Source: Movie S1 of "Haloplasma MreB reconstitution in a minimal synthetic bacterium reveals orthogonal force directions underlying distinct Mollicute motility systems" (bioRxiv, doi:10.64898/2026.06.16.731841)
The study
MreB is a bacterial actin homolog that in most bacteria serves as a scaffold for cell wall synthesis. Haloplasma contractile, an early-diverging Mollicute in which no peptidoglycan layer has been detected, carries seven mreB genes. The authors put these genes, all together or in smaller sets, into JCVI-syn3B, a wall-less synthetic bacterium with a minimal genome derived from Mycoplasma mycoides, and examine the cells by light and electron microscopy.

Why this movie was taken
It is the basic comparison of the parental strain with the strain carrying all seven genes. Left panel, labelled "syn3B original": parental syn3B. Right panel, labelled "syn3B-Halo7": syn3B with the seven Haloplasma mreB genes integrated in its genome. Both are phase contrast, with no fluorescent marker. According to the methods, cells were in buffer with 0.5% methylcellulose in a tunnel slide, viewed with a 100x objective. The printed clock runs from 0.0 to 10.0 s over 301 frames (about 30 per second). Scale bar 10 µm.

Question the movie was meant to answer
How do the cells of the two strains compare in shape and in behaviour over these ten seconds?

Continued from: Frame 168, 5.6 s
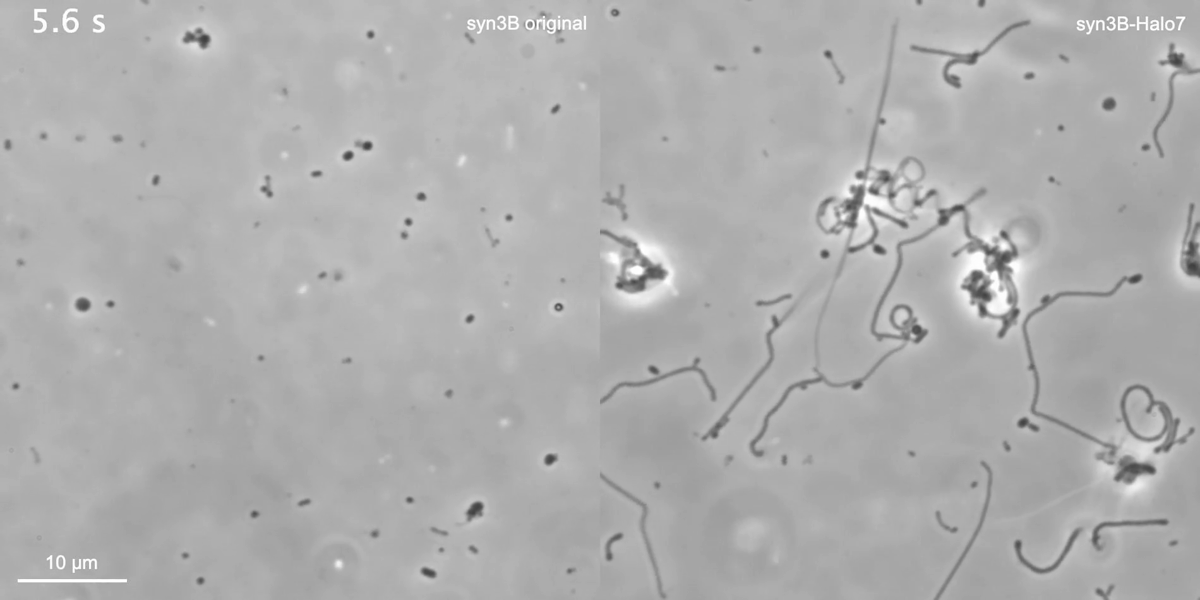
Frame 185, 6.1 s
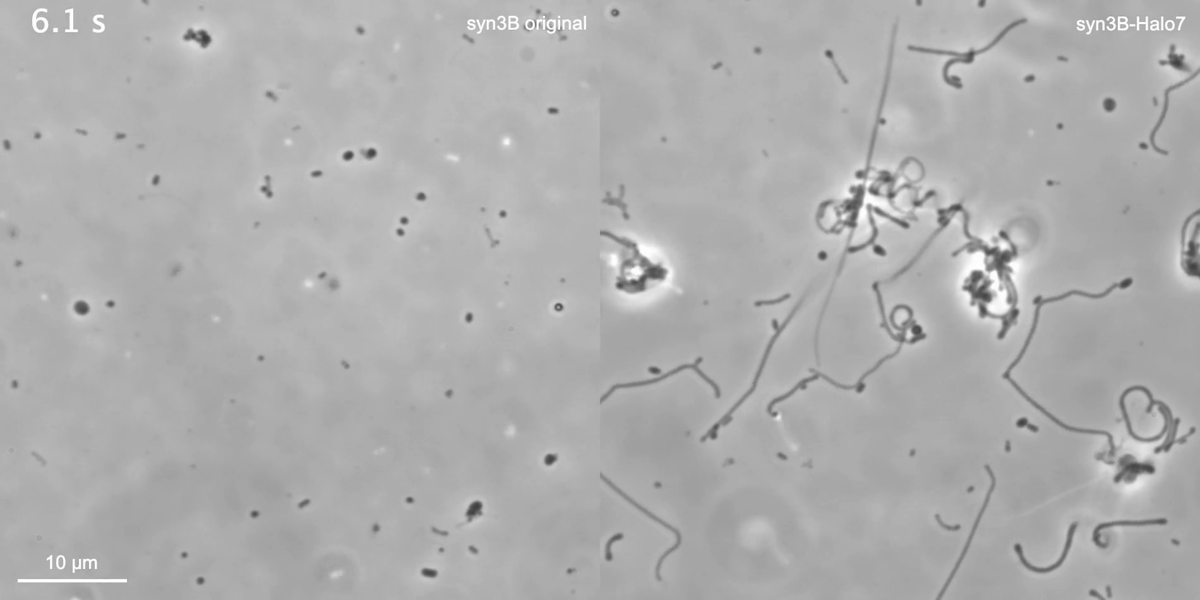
The Halo7 filaments extend the reversals begun near 5.3 s, with less sign of simple pulling. In the filament rising from the coil, the leading bend runs about 4 µm back toward the coil while the rear bend stays close to it. The segment between them shortens by nearly half, and the leading corner sharpens, whereas tension should open it. The two bends are therefore not rigidly linked, and a boundary between MreB-set body states probably moves by itself. In the bulge-bearing filament, the lower corner also backs up about 4 µm, reaching the bulge, which shifts sideways, and from 5.8 s a new sharp bend rises beside the lower clump.

On the coil's other side, the hooked end appears to shorten, but its bright defocused continuation lengthens and turns, so it is probably bending out of plane rather than contracting. A new wave forms beside the coil. Elsewhere bends still run outward: an angular filament's corner travels about 4 µm toward its end, and the zigzag on the long filament moves toward the knot and softens. Direction remains a local property.

Parental cells still only drift and reorient.

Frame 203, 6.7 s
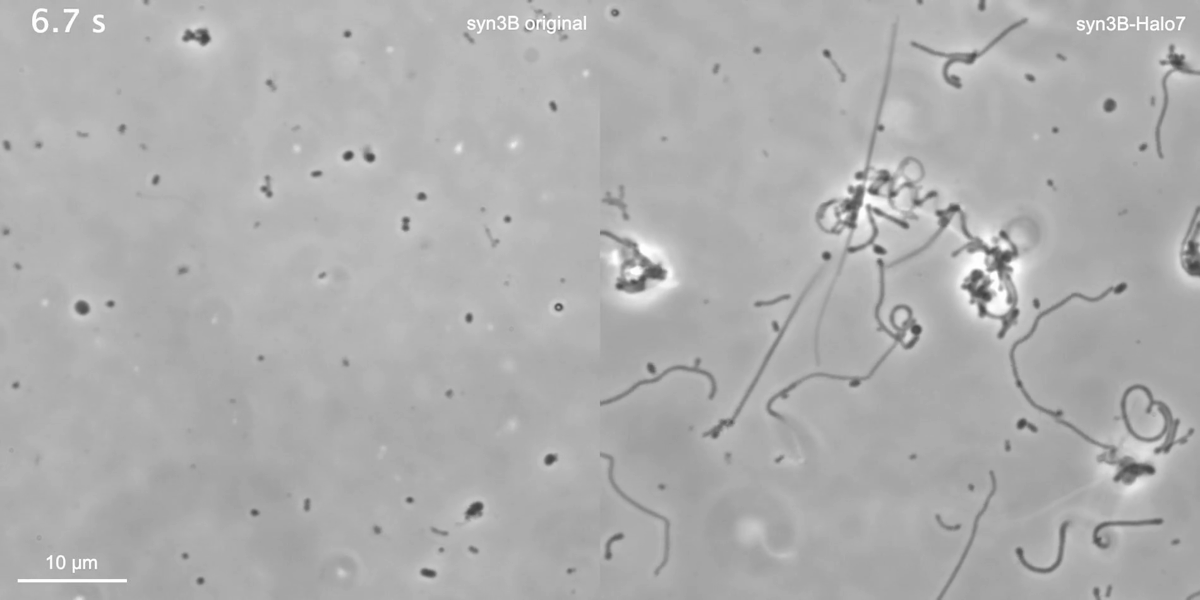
The Halo7 filaments flip bend direction again and carry bends in trains, a new one following before the last has left. In the filament rising from the coil, the leading corner holds until about 6.4 s, then runs some 2 µm back outward at roughly 8 µm/s; the part beyond it tilts out of focus and returns, so bending is three-dimensional. In the bulge-bearing filament, the bend raised beside the lower clump sets off near 6.3 s and runs 4–5 µm away from it, its crest sharpening. The older corner ahead passes the bulge by 2–3 µm and softens into an arc, as would happen if a boundary between MreB-set body states broadened or the body recoiled.

The long filament's zigzag reaches its knotted end, which briefly hooks, leaving a straight body clear of a small cell that had seemed attached. In a shorter filament with a free tip, a bend moves about 2 µm and runs off the tip, while a second forms about 3 µm behind it near 6.4 s and follows. Free tips therefore let waves leave.

Parental cells still only drift and reorient.

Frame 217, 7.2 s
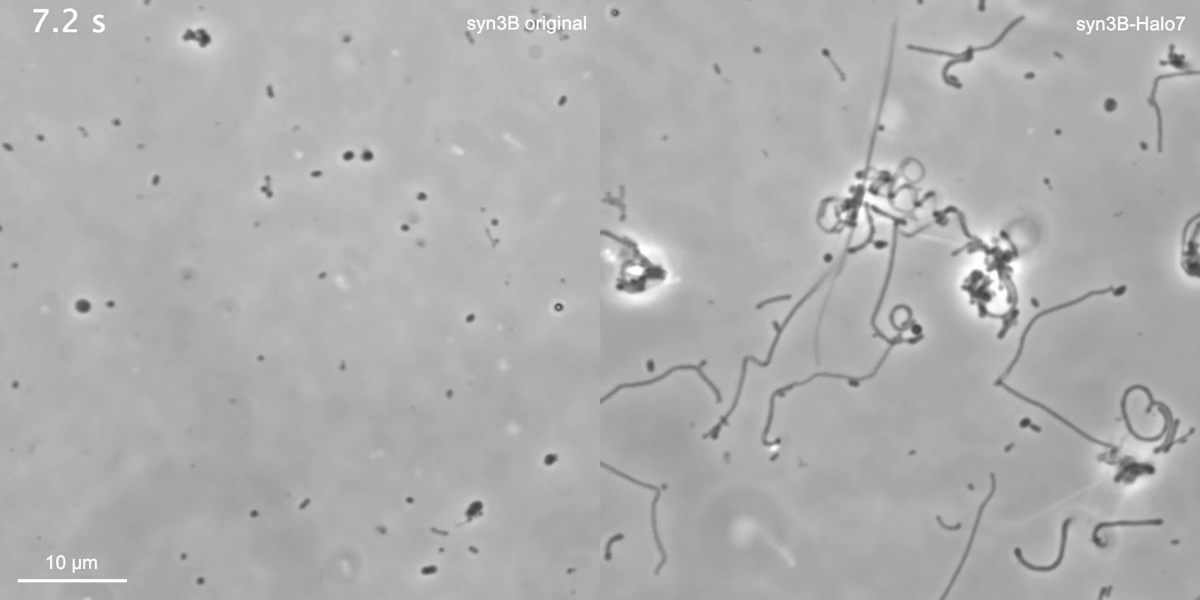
The Halo7 filaments can drive a sharp bend through a stretch that has just softened. In the bulge-bearing filament, the bend that set off from the lower clump runs about 6 µm more, at up to 13 µm/s, and reaches the bulge by 7.2 s, leaving a straight limb of about 12 µm behind it. It has travelled some 11 µm in one second without losing its sharpness, whereas recoil alone should open it. The boundary between body states is therefore probably renewed as it goes, perhaps as MreB polymers switch in a short stretch just ahead.

The long filament starts another bend beside its knot, where the zigzag had just arrived. It travels about 5 µm inward in about 0.4 s and becomes a double kink, repeating the wave of 4.0 s but going further. An arriving wave may thus set off a returning one.

Beside the coil, the leading corner runs outward about 4 µm while the rear bend nearly stays put. The segment between them almost doubles, and the body beyond folds into a second bend, suggesting transfer between segments rather than growth.

Parental cells still only drift and reorient.

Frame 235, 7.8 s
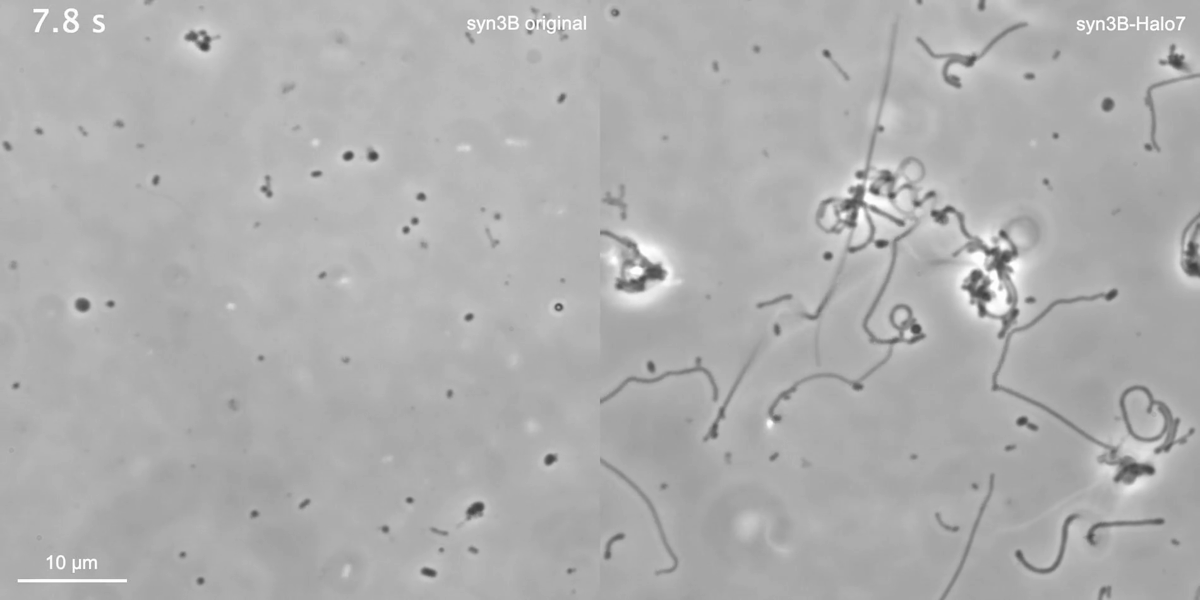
The Halo7 filaments now carry single bends over long distances in opposite directions at similar speeds. On the long filament that passes the upper clump, the bend started beside its knotted end runs another 6 µm or so away from the knot in 0.6 s. The segment between its two kinks lengthens before its far end tilts out of focus, while the knot stays put, so bending again passes through the body, this time in three dimensions. On a separate filament, a corner travels about 7 µm outward and ends as a small hook at the free tip. Both move at about 10 µm/s, close to Spiroplasma kinks (10–12 µm/s, PMC6244147), so direction may be set by where MreB polymers begin switching rather than by different machinery.

The bulge-bearing filament's lower corner rounds, then sharpens again by 7.6–7.8 s. Beside the coil, the leading corner nearly stalls, then slips back about 1.5 µm, while the filament on the other side opens into an arc.

Parental cells still only drift and reorient.

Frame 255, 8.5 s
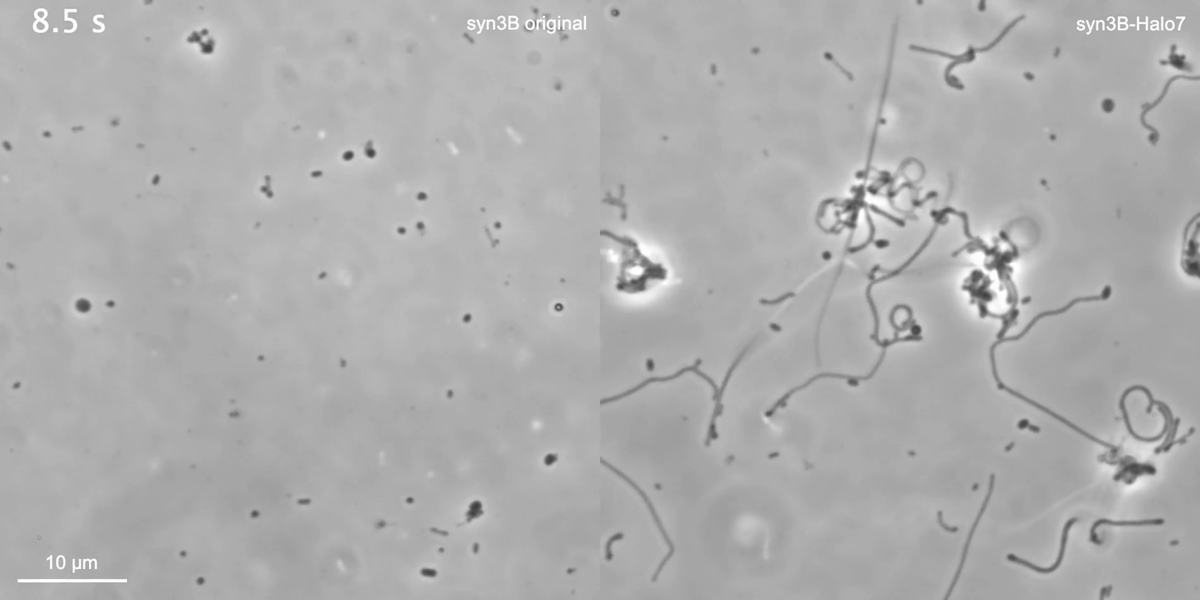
The Halo7 filaments keep driving bends past fixed points on their bodies, and the wave that left the long filament's knotted end has not faded. Its kink travels another 6–7 µm, still near 10 µm/s, while the lower end hardly moves and the defocused stretch behind lengthens. Sustained speed over this distance suggests renewed local drive, probably successive MreB switching. The kink leaves the line of a faint, straight filament that runs through the upper clump and stays still, so that one is a separate body, and the moving one continues toward the neighbouring clump.

In the filament rising from the coil, the leading corner runs about 4 µm back toward the coil, and a longer distal stretch comes into focus beyond it. The bulge-bearing filament's corner opens as bending shifts about 3 µm past the bulge, away from the lower clump. Another filament's tip hook becomes a sharp corner farther inward.

Parental cells still only drift and reorient.

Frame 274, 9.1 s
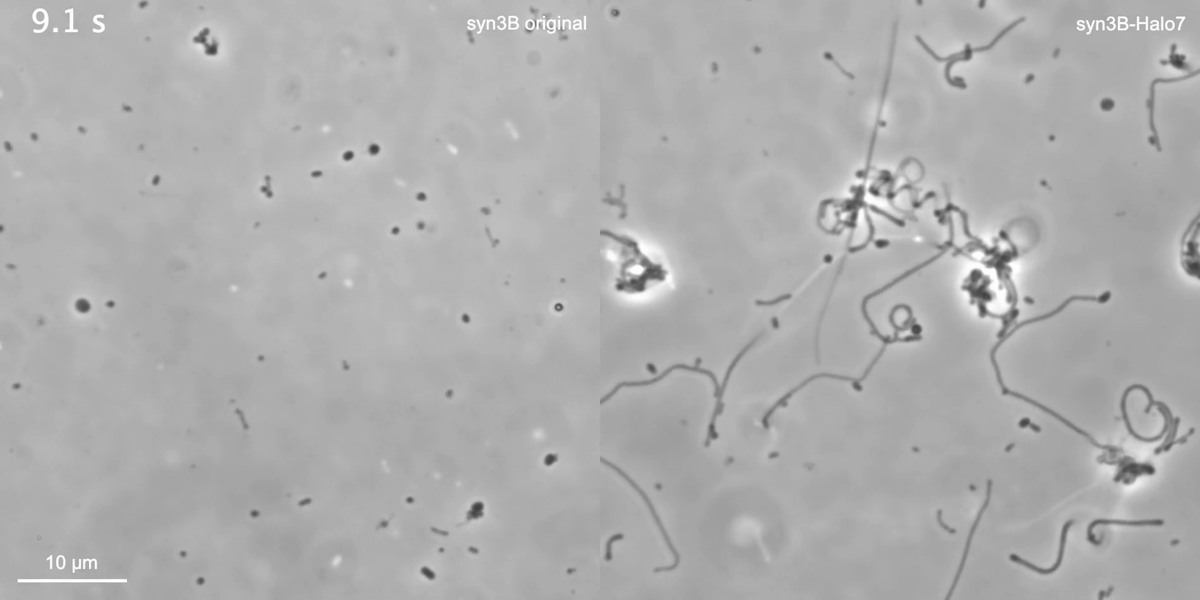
The Halo7 filaments carry the wave from the knot onward without losing speed. In the long filament, the kink runs another 6–7 µm toward the neighbouring clump at about 10 µm/s, curling into a small hook on the way. Behind it the body stays nearly in line, and the stretch ahead leads into that clump, which is its far attachment.

Where this body crosses the filament rising from the coil, that filament acquires a new bend at the crossing, which moves outward about 6 µm with the kink. Because the bend rides on the crossing, dragging by the other body is at least as likely as MreB switching. The corner that led at 8.5 s does not travel outward; it opens into an arc, then sharpens again near the coil as the segment between becomes straight.

On the coil's other side, an arc folds into a corner beside an attached small cell. A distant wavy filament becomes a sharp L with a straight limb, so tightening and straightening again occur together.

Parental cells still only drift and reorient.

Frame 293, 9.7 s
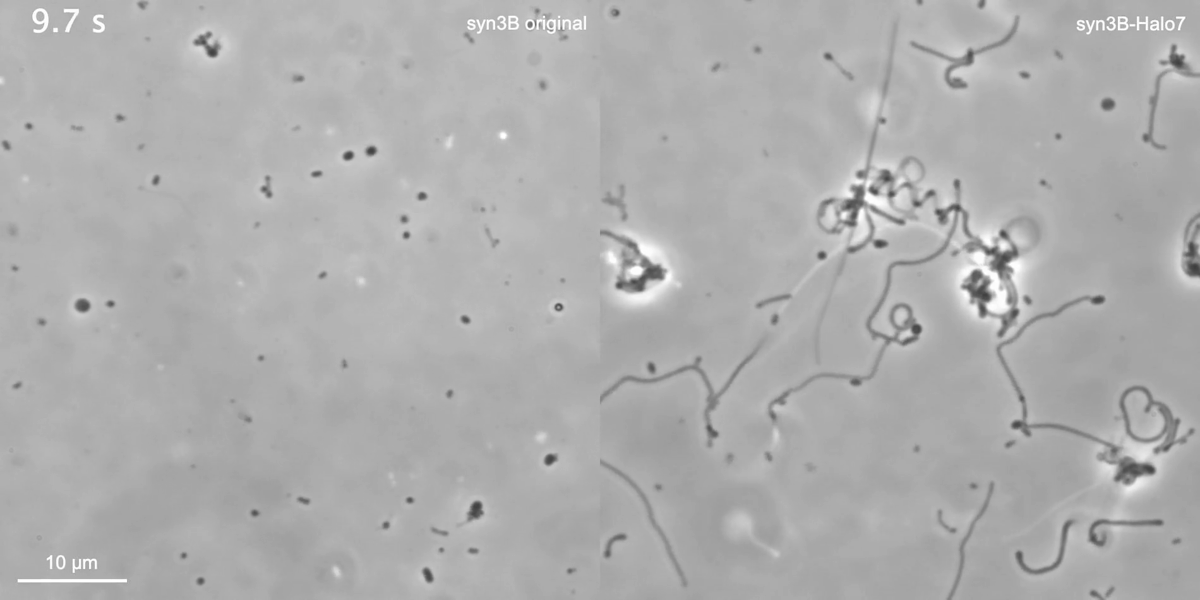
The Halo7 filaments start waves repeatedly at an attached end. In the bulge-bearing filament, a bend appears beside the lower clump near 9.1 s and runs about 7 µm away from it in 0.6 s, at roughly 11 µm/s, as others did from this place at 2.6 and 6.3 s. The corner at the bulge opens, while the arc above sharpens. This end also absorbed a corner at 4.5 s, so it can both receive and start waves, and MreB switching probably has no single direction.

In the filament rising from the coil, the leading corner broadens into an arc as the free tip swings upright beside the clump. A new corner develops in the formerly straight segment and sharpens almost in place. It lies away from the crossing, so dragging by the other body is a weaker explanation here.

Elsewhere, one terminal hook opens while another filament's straight limb gains one. Parental cells remain small and only drift and reorient. Across the movie, sustained bending belongs to the MreB-bearing filaments, although many small Halo7 cells do not show it. Little net swimming results, apart from the one filament that advanced into the field.

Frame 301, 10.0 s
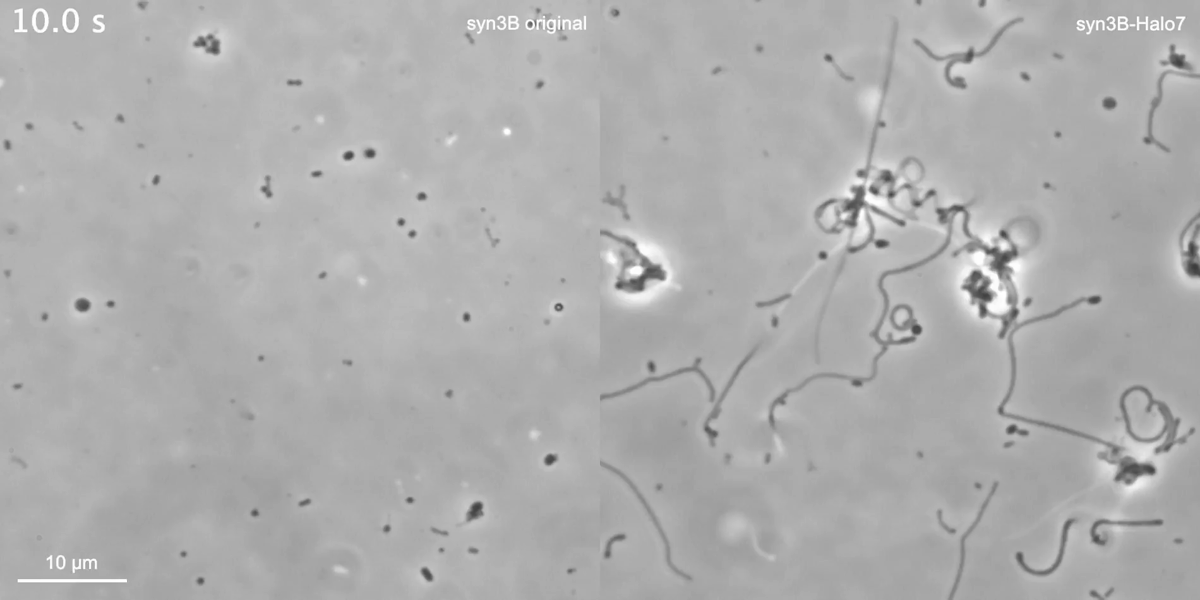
The Halo7 filaments can also move two bends in step, which qualifies my emphasis on separate pacing. In the bulge-bearing filament, both corners shift about 2–2.5 µm away from the lower clump in 0.3 s, roughly 8 µm/s. The limb between them stays near 8 µm long and reverses its tilt, while the limb on the clump side lengthens and the one beyond the upper corner shortens. Small cells beside the lower corner stay behind. Paired *Spiroplasma* kinks keep their spacing in this way, so MreB switching at two boundaries may be coordinated, although the whole body sliding out of the clump could contribute.

In the filament rising from the coil, the new corner moves about 1 µm toward the coil, the bend nearer the coil opens, and the upright tip tilts out of focus within 0.1–0.2 s. Another filament's free tip gains a hook.

Parental cells still only drift and reorient, so motion is ending no sooner in Halo7 than it began: the bending persists throughout the ten seconds.

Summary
Parental syn3B, lacking MreB and a wall, remains small dots and short ovals, about 0.9 µm long at the median, that only drift and rotate throughout. The strain with seven MreBs forms filaments, some over 20 µm long, among small rounded cells. The filaments bend from 0.1 s to 10.0 s. Sharp corners form, travel several micrometres past side bulges that move much less, pause, reverse (5.3–6.1 s), merge when they meet (3.3 s) and restart. Fast runs move at about 10 µm/s, some at 13 µm/s or slightly more. A ring about 2 µm across hardly changes, although the turn of filament around it peels off. Neighbours bend independently, which argues against shared flow, and straight bodies acquire kinks, which recoil alone would not produce.

MreB polymers under the membrane probably switch bend or twist segment by segment, using ATP, but neither polymers nor ATP use is visible. Several of the long filaments are held at clumps or knots, so tension may contribute there; the free-tipped filament at 0.1–0.6 s shows that a bend can start and run without a held tip.

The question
The parental cells are compact and move passively; many Halo7 cells are long filaments that change shape actively. The movie answers this contrast clearly for these two fields. The 0.0 s frame shows the shape difference. The behaviour shows in the series 2.9, 5.0, 7.8 and 10.0 s, especially in the filament rising from the coil and the bulge-bearing one, while parental forms stay unchanged.

The answer is partial beyond that. Many small Halo7 cells look and behave like parental ones, and their proportion was not measured. Phase contrast cannot show whether filaments are divided, though a companion Hoechst movie of this strain shows about twenty separate nucleoids in a row along one filament. Most filaments are held in clumps, so swimming is barely tested: one advances tip first by about 13 µm between 1.8 and 5.2 s, but its rear is out of view and it then slips back slightly. Mechanism and the role of each MreB remain open.

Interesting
1. Bends start at clumps, near tips or mid-body, reverse, and can cancel on meeting. The attached end of the bulge-bearing filament launches waves at about 2.6, 6.3 and 9.1 s, yet absorbs one at 4.5 s. MreB switching may therefore lack a fixed direction, unlike the usually front-to-rear kinks of Spiroplasma (PMC8432965). I am confident of the movements, less of the cause. Kymographs of isolated filaments, three-dimensional imaging and ATP depletion would test it.

2. Small Halo7 cells coexist with bending filaments although the strain carries the genes in its genome. Expression may vary, or visible bending may need a minimum length. The difference is clear, the reason a guess. Tagged MreB, compared with cell length and bending, could separate these, and a membrane stain would show whether filaments are divided.

3. The bulge-bearing filament's far end, with a rounded cell or swelling, moves about 6 µm nearer the larger clump, mostly after 5.0 s, as the body folds. Anchored filaments might thus haul loads. I am confident of the displacement, moderately of active pulling, since drift could help. Beads attached to filament tips in an optical trap would measure force.

